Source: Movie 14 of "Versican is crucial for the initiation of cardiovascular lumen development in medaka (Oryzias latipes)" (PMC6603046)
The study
The authors screened ENU-mutagenised medaka (Oryzias latipes) for recessive mutants with altered embryonic cardiovascular development, isolated a line called lht, and use it to study the extracellular matrix proteoglycan versican in the heart and blood vessels.

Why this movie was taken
It is one of a pair testing how embryos respond to being touched with a needle; Movie 13 is the wild-type embryo and this one is the lht mutant. Single panel, greyscale transmitted-light view, with no fluorescent marker, label, clock or scale bar visible in the first and last frames. The embryo's position and orientation differ between those two frames. The main text does not describe this test, so embryo age, frame interval, magnification and number of touches are not known. The file has 1204 frames but only about 361 distinct ones, so many are repeats.

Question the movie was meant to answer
What, if anything, does the lht embryo do when it is touched with a needle?

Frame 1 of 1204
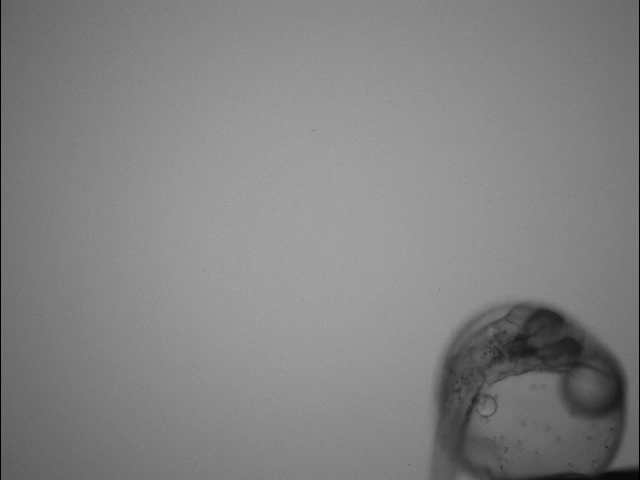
The embryo is a medaka in mid-development, out of its egg envelope but still wrapped around its yolk. Its head carries two eyes that are only partly darkened by pigment, with paler brain tissue next to them, its trunk bends around the yolk and leaves the field, and pigment cells are scattered behind the eyes and along the trunk. The yolk, its food store, holds one large oil droplet near the head and smaller ones by the trunk.

In fish embryos generally, touch excites trigeminal endings in the head skin or Rohon-Beard endings in the trunk and tail. These drive hindbrain and spinal interneurons, then motor neurons, and the trunk muscle contracts on one side to give a coil or flick within a fraction of a second. The needle test asks whether this whole chain works in an lht mutant selected for a cardiovascular defect. An active bend would mean that nerve and muscle function despite that defect; a failure would not say which link had broken.

At the start the embryo lies curved, with no sign of damage or opacity in its visible tissues. A dark wedge beside the yolk may be the needle, but contact is not clear. One still cannot show movement, heartbeat or blood flow, so responsiveness is still untested.

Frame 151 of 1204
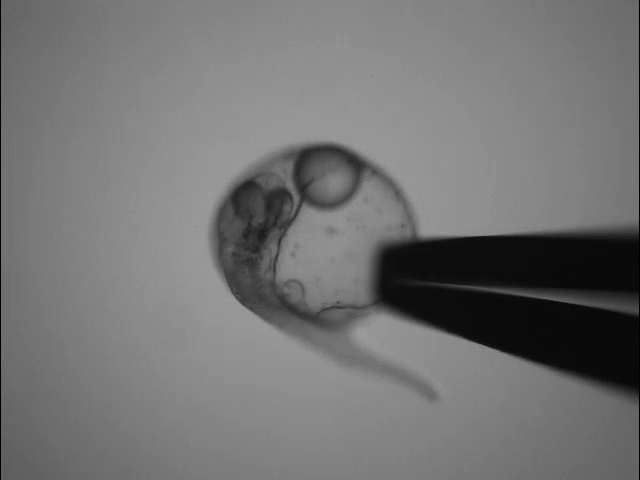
The embryo has been pushed and turned, but its trunk shows no clear active bend. The dark wedge is indeed the instrument, with two prongs like closed forceps. It pressed into the yolk beside the large oil droplet, denting the surface, which rounded up again once released, as expected of a fluid-filled sac under an elastic membrane. Later, at another yolk contact, the head, droplets and trunk had turned together by roughly a quarter turn, which fits passive rolling better than a muscle-driven coil.

The tail, now wholly in view, extends free of the yolk. Its tip was hooked toward the yolk at the first contact and is straighter now; muscle, drag or a changed viewing angle could each explain this, and a brief flick could fall between these moments.

These contacts are on yolk, where the skin is probably less richly innervated than on head or tail, so missing movement here is weak evidence of a sensory or motor defect.

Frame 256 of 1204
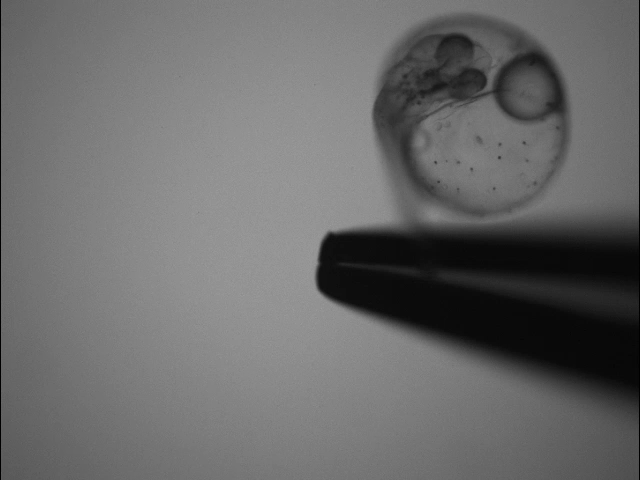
The instrument now reaches the tail, a better test than the yolk, and the embryo still gives no clear active escape. When the prongs come against the tail tip, the tip hooks toward the yolk, while the head and trunk keep their posture. It has largely straightened again soon after the instrument moves off. A bend confined to the contact site fits passive deflection and elastic recoil of a flexible tail better than a coil, in which muscle along one side would shorten and bend the trunk. A weak local contraction, or a flick between these moments, remains possible.

The instrument then passes over the yolk and trunk, and the tail keeps nearly the same line. By the end the whole embryo has been carried away and turned, with the tail partly hidden by the prongs, so pushing or dragging explains the displacement more simply than swimming. If the lack of response is real, sensory, spinal or muscle failure, or general ill health from the cardiovascular defect, could each be responsible.

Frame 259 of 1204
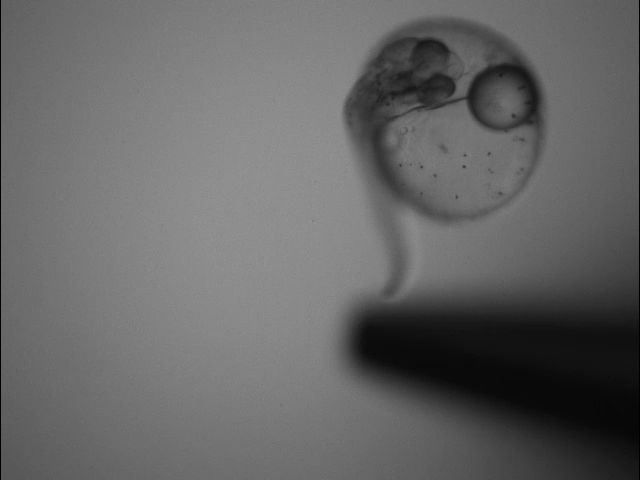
The mutant still gives no clear escape response. As the forceps draw back from the tail, the whole embryo shifts a short way and turns slightly, while its eyes, large oil droplet and trunk keep nearly the same arrangement. This fits being carried by the instrument or by the water it moves, since an active coil would change the bend of the trunk relative to the head.

The tail, partly hidden before, is exposed again, and its end curves away from the yolk, opposite to the earlier hook at the tail tip. The retreating prongs, still close to the tip, could have dragged this flexible end sideways. A contraction of the tail muscle on the outer side could produce the same curve, and because the tail was covered, the moment it bent was not seen. Whether the curve relaxes or is followed by a bend to the other side would help separate recoil from muscle activity.

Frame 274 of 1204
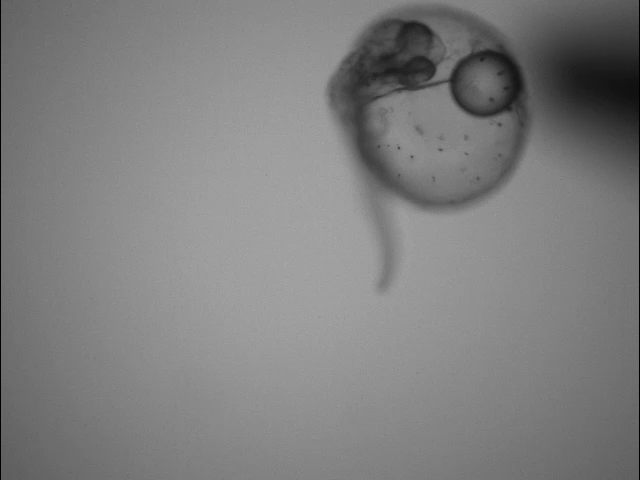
The tail's outward curve relaxes as the forceps leave, and no bend to the other side follows, so the mutant still shows no clear touch-evoked response. The hooked end straightens mostly as the prongs move away from the tip, then keeps a gentle curve. This favours the earlier reading of passive deflection followed by elastic recoil, probably from the springy notochord and surrounding tissue. A brief local contraction that then relaxed would look similar, but in fish embryos generally, a touch-evoked coil bends much of the trunk and is often followed by a bend to the opposite side.

The forceps then come round to the yolk on the side away from the tail, where contact is likely but no dent is clear. The head, oil droplet, yolk and tail shift together by a small amount with little change in trunk posture, consistent with a nudge or moving water rather than swimming.

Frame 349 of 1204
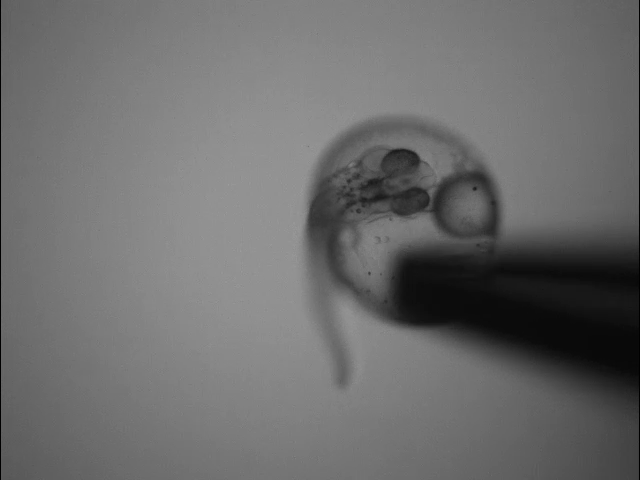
The mutant now makes its first clear muscle-driven movement: the tail bends to one side of the body and then the other, while the forceps are at the head end. The forceps first cover the head and oil droplet, probably pressing there, and the tail stays nearly straight. As the prongs slide back toward the droplet's edge and the embryo shifts tailward, the tail first draws in against the yolk, then folds sharply outward so that its tip crosses to the outer side of the trunk, then hooks back toward the yolk and rises almost end-on. Each reversal is complete within about one distinct image. The tail then unbends to a gentle curve.

Nothing visible touched the tail, and drag on an embryo pushed one way should fold its tail one way only. The reversal therefore favours trunk muscle contracting on opposite sides in turn, which needs working spinal circuits. Zebrafish embryos make comparable double coils before they can swim (PMC4179717). Touch to the head, carried by trigeminal neurons, is the likely trigger, although spontaneous timing cannot be excluded. No swimming follows, and the head view barely changes while the tail unbends.

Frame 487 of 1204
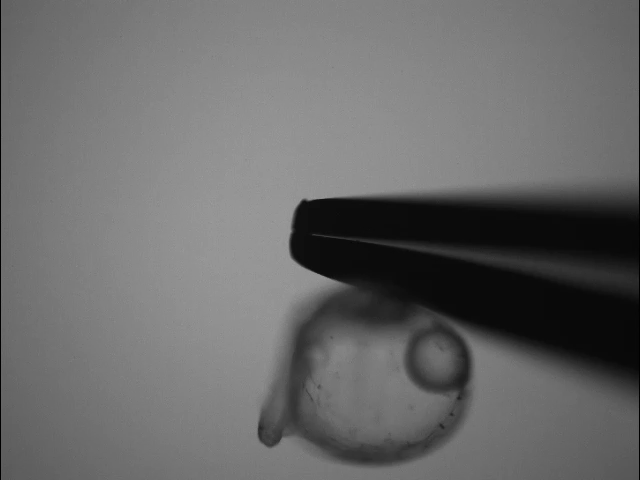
The mutant now makes a larger muscle-driven response, a repeated coil of the whole trunk after the forceps press at the head and oil droplet. The tail is nearly straight at contact. Next the trunk folds into a broad loop against the yolk and the head twists; the loop opens partly, then the trunk coils again more tightly, with its end curled under. This tight coil is still held as the prongs draw clear of the body. The tail then reopens over several images to a gentle curve and the head regains its earlier posture, though the embryo remains displaced away from the forceps.

Fine lines fan across the yolk from the folded trunk, persist after the prongs leave, and vanish as the tail reopens, so they are probably creases pulled by the bending body. Nothing visible touched the tail, and a coil that tightens again and outlasts the push is hard to explain by drag. Touch to the head is the likely trigger, though spontaneous timing is possible.

Later contacts over the droplet and head leave the tail extended, so any response is inconsistent. The embryo finally lies rolled, its head hidden by the forceps and its tail tip bent outward and seen nearly end-on. This roll was probably imposed by the forceps.

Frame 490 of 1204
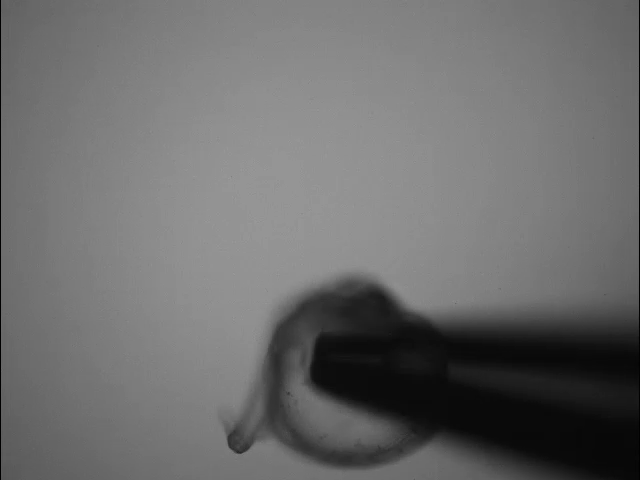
The mutant is pushed again without a clear escape response. The forceps slide off the head and across the yolk and oil droplet, and the yolk and tail shift together by a similar distance away from the instrument, as expected if the embryo is carried by contact or moving water. The head, uncovered, bulges beyond the yolk but is too blurred to show whether its own posture changed.

The tail keeps the outward bend near its tip that followed the last press on the head. A faint, thin margin, perhaps the fin fold, shows more plainly beyond the sharply focused end, but it was already visible just after that press, so a slight change of view explains it better than a new contraction. No broad trunk loop like the earlier coil appears, so this push adds no evidence for touch-evoked muscle activity.

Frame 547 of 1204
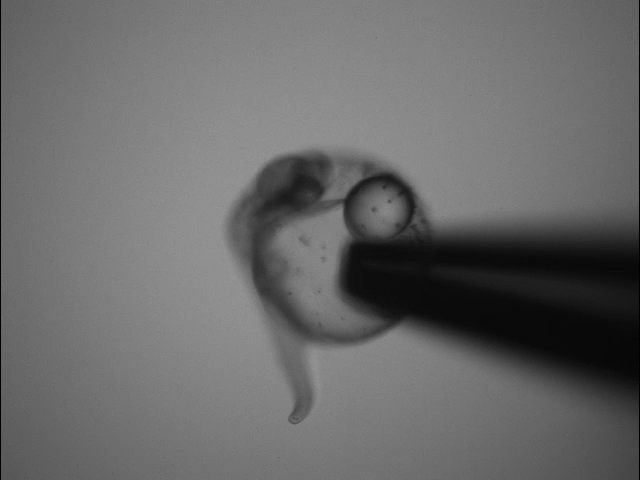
The mutant first rests with the forceps away, then is pushed and rolled, with no clear coil or escape. The instrument next presses the yolk on the side facing the tail, puckering its membrane, which smooths again on release. Head, droplet and tail all turn the same way by a similar amount, as a passively rolled body would. The tail tip keeps its outward bend during the undisturbed pause and after rolling. This bend is most hooked during contact, then opens slightly, but does not reverse. The last contact, over the yolk near the droplet, leaves the trunk unchanged.

The thin strand that has joined the underside of the head to the oil droplet in several earlier views now crosses a clear space in profile. It looks like a stretched heart tube in a swollen pericardium, as in other fish heart mutants. The strand opens into a narrow loop as the embryo rolls, closes toward a line and opens again. That suggests a tube filling and emptying, but the body is turning at the time, so a beat is not yet secure.

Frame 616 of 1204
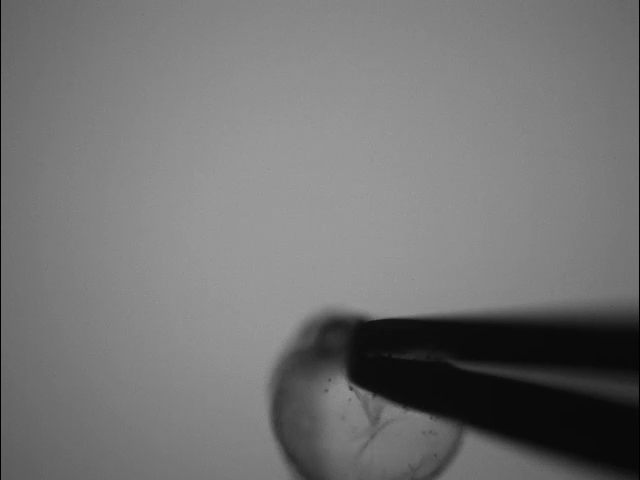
The mutant contracts its trunk muscle on one side and then the other, in the most extreme bends so far. Pressed on the yolk in front of the head, it first rolls to show both eyes with its tail extended. The trunk then coils inward beneath the body, on the side of the forceps, and opens to a wide hook. As the yolk is dented further the bend reverses: the tail tip crosses to the outer side of the trunk, then doubles back along it, reaching well toward the head, before reopening to a sharp elbow. The forceps are not visibly on the tail. The embryo is being pushed tailward, so drag may exaggerate the second fold, but it would not produce an inward coil followed by an outward one. Spinal circuits and muscle on both sides therefore seem at least partly functional. No sustained swimming follows.

Later, with the forceps over the droplet and beside the head, the embryo is driven tailward until its tail leaves view, so a response there cannot be judged. Branching yolk creases appear under this pressure while the tail is not coiled, so pressing as well as trunk bending can fold the yolk surface.

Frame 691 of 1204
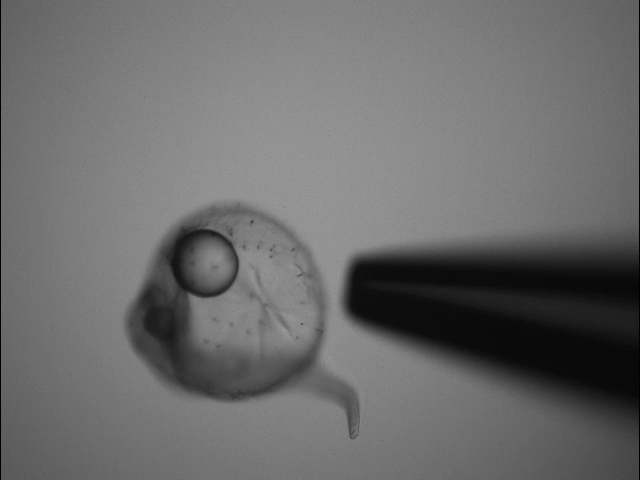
The mutant probably bends its tail forward once more after a press at the head, before it leaves the field. As the forceps slide off the head, a thin, translucent tail tip appears beside it on the outer side of the trunk, pointing headward, although the tail had just extended away from the yolk. It is gone from view almost at once. This repeats the fold along the trunk seen after the last press, but the embryo is also being driven tailward, so drag may contribute. While the forceps are away, only the top of the head is visible and shifts little. The embryo then returns without the forceps in view; the operator probably moved the dish, though swimming cannot be excluded when the tail is hidden.

Back in view, the strand under the head briefly swells into a rounded pouch and narrows again while the head keeps its posture, consistent with a heart chamber filling and emptying.

The forceps next press where the tail leaves the yolk, and the body rolls to bring the droplet above the head. After they withdraw, the tail is bent partway along, its tip angled away from the instrument. This could be weak contraction, deflection or a curve already present. The branching yolk lines remain with the forceps clear, so they may be lasting folds in a slack surface or superficial vessels.

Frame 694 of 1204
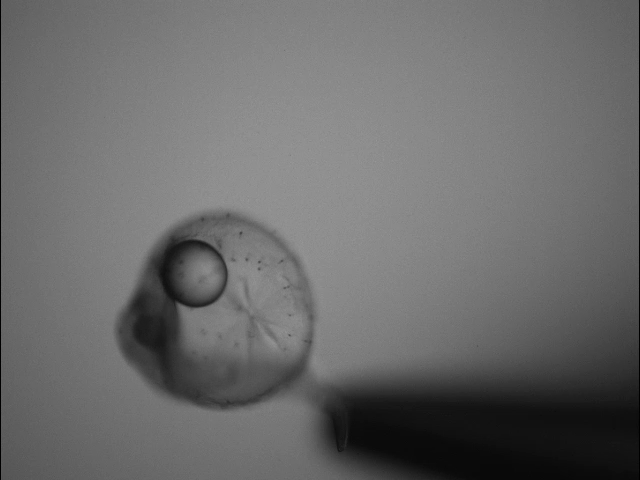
The mutant gives no visible response as the forceps come down over its tail, the region where touch should most directly excite Rohon-Beard endings. Head, oil droplet, yolk and tail tip all shift together by a similar small distance, in roughly the direction the forceps swept, so the embryo was probably carried by contact or moving water rather than moving itself.

The tail keeps the partway bend seen just before, its tip still angled the same way beyond the prongs, neither tightening into a coil nor flicking to the other side. Because the bend is unchanged while the forceps move from beside the yolk to the tail, it more likely predates this contact than answers it, though whether it is resting curvature or sustained muscle tension cannot be told.

The prongs are blurred and may lie above the tail without pressing it, and only a moment has passed, so a delayed response is still possible.

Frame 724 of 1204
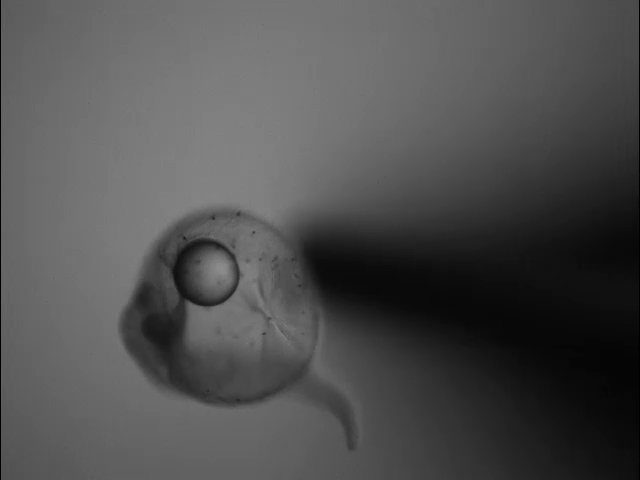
The mutant shows no delayed response to the tail contact. As the forceps draw away, the tail comes fully into view and holds the same partway bend, with head, droplet and yolk almost still. A coil or swimming bout would probably have left the embryo displaced or reoriented, though a very brief flick could be missed. The bend also persists without the instrument nearby, so it is more likely a resting curve than deflection by the prongs, although sustained muscle tension remains possible.

The forceps then sweep back over the tail and its base and up along the yolk edge. The droplet, yolk creases and pigment cells shift toward the instrument more than the body outline does, indicating a slight passive roll. The tail's elbow opens into a gentler, blurrier curve; this could be a new viewing angle, drag or slight muscle relaxation. No opposite bend follows, so even this pass near the tail evokes no clear escape, unlike the earlier large bends.

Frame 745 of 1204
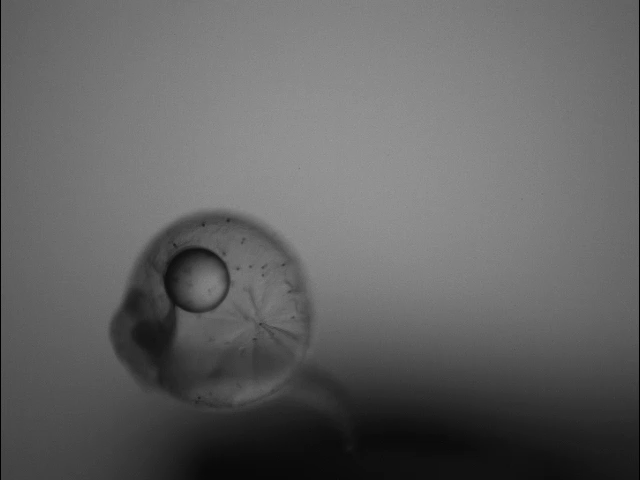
The mutant still makes no clear escape as the forceps slide from the yolk edge, across the tail base and over the tail. The head, droplet and yolk make a small headward shift during this sweep, then stay almost still while the prongs linger over the tail, so the shift was probably a push or moving water rather than swimming. The tail, though faint against the instrument, keeps essentially the same gentle curve, with no coil or opposite bend. This is a longer opportunity for tail touch to act, but the prongs are blurred and may lie above the skin without pressing it. The result therefore adds modestly to the evidence for weak or inconsistent responses, without showing that sensation is lost.

With the prongs off the yolk, its lines spread like a star from one point. This favours puckering around a tethered or previously pressed spot, though converging vessels remain possible, and the forceps' shading may heighten their relief.

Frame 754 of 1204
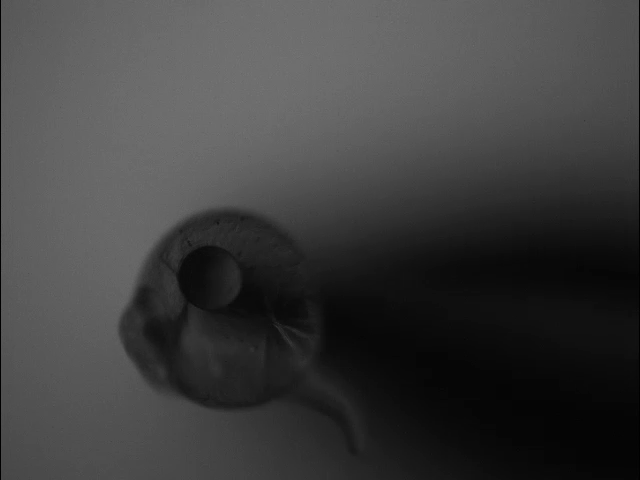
The mutant still makes no coil or escape as the forceps sweep off the tail and up to the yolk edge opposite the head. The embryo drifts slightly tailward, toward the instrument, and then nearly stops. The droplet and yolk folds move a little farther than the head and yolk outline, so the body has probably rolled slightly, dragged by the prongs or the water they move. Swimming is unlikely because the tail emerges from the shading with the same gentle curve. No delayed response to the long pass over the tail is visible, although the forceps partly hid it midway.

The radiating yolk lines, dark before, now include bright ones as the forceps change the lighting. Folds bending light would do this, whereas blood-filled vessels should mostly stay dark. This strengthens the case for a puckered yolk surface, but leaves its cause open: slack tissue, tethering or earlier pressing.

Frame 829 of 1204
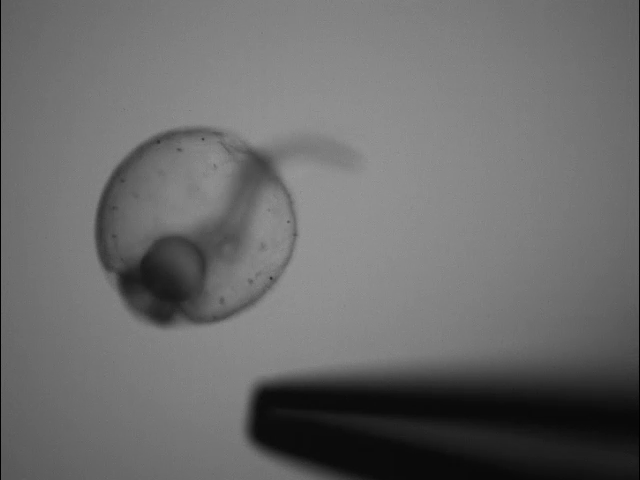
The mutant is rolled by a firm press on its yolk, and still makes no identifiable escape. While the forceps sweep around the yolk edge and down over the tail base, the body barely moves and the tail keeps its gentle curve. The prongs then come into focus beside the oil droplet, and the yolk becomes slightly flattened as the whole body turns over. The trunk now shows through the yolk and the droplet overlaps the head, a change of view that passive rolling explains well. Once released, the yolk is round again.

The tail disappears during the roll, then extends on the far side from the forceps in a smooth, out-of-focus curve. It could have coiled briefly beneath the yolk, but foreshortening or concealment is as likely, so this is not good evidence of muscle contraction.

The star of folds is no longer seen face-on. Fine wrinkles remain near the tail base, perhaps the same pucker viewed at the edge, which would suit a local surface feature carried round with the yolk.

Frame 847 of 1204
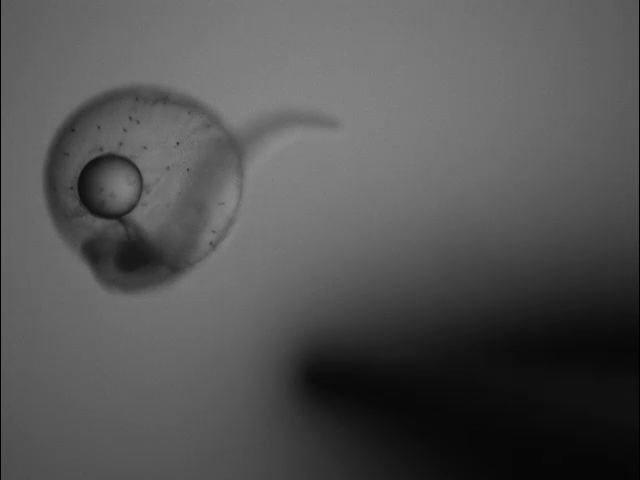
The mutant rolls back over after the press, and its buoyant oil droplet probably does the work rather than its muscles. The forceps lift away without visible contact. The droplet then climbs from over the head onto the upper face of the yolk and comes into sharp focus, carrying the surface pigment cells with it. The roll is quick at first and then stops with the droplet uppermost, as expected if light lipid floats the yolk upright, though water stirred by the forceps could contribute and probably explains the drift away from them. The tail keeps nearly the same gentle curve, only sharper, with no coil or beat. Some earlier small rolls that I put down to drag may also have included this self-righting.

The new view shows a thin dark strand, possibly double, running from the head to the droplet's edge. It fits the stretched heart tube suggested earlier, with its inflow end on the yolk, but a vessel or tissue fold remains possible, and no beating can be judged.

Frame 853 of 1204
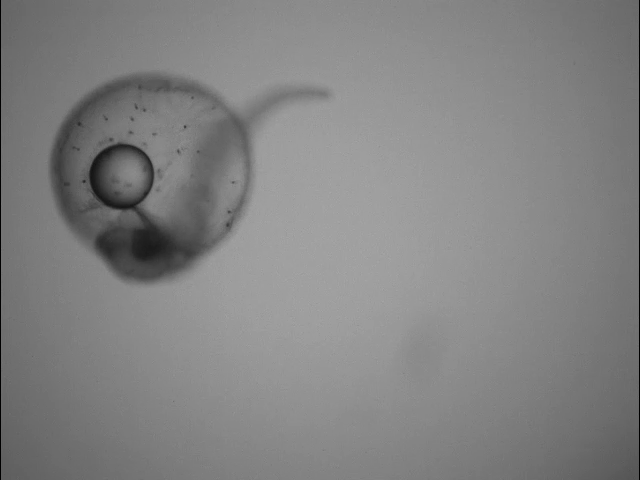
The mutant is carried a short way and back as the forceps leave, with no sign of swimming. It first moves away from the instrument, then returns part of the way and beyond in the other direction, nearly stopping once the forceps are gone. Stirred water or a dish movement explains this reversal best, because the tail shows no coil or alternating beat. The tail tip turns only slightly further outward relative to the yolk, which a small roll could produce, although weak muscle tension is possible.

The oil droplet stays on the upper face of the yolk, in nearly the same relation to the head, so the self-righting roll seems essentially complete.

The dark strand still joins the head to the droplet's edge and stays straight throughout. Its persistence makes a real anatomical connection more likely than a passing fold, and a stretched heart tube remains plausible, but whether it beats cannot be judged.

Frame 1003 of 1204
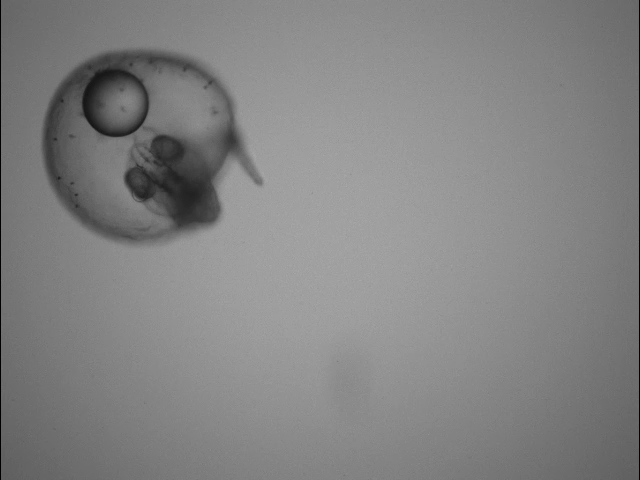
The mutant now bends its tail repeatedly with no forceps in view, the best evidence so far that its spinal motor circuits and trunk muscle work. It first rests, almost still, with its tail curved outward. The tail then swings abruptly to lie beside the head and the body turns until both eyes face the viewer. For roughly the next 80 frames the tail keeps moving: it swings partly back out and in again, extends fully once, then bends headward several more times, passing through nearly end-on views. Every large bend is toward the head side, with partial relaxation between, so this is a bout of one-sided flexions rather than alternating swimming strokes. Rolling or drag would not move the tail so often. The droplet ends farther from the top of the yolk, so self-righting is also unlikely; muscle probably turned the body. With no touch visible, spontaneous activity is likeliest, although a delayed response is possible. The movement turns the embryo without carrying it away.

During the rest beforehand, the strand between head and droplet bows and tightens regularly, about once every 15 frames, while head, yolk and tail stay still. This rhythm identifies it as a beating heart tube, stretched between head and yolk, though it does not show that blood is moved.

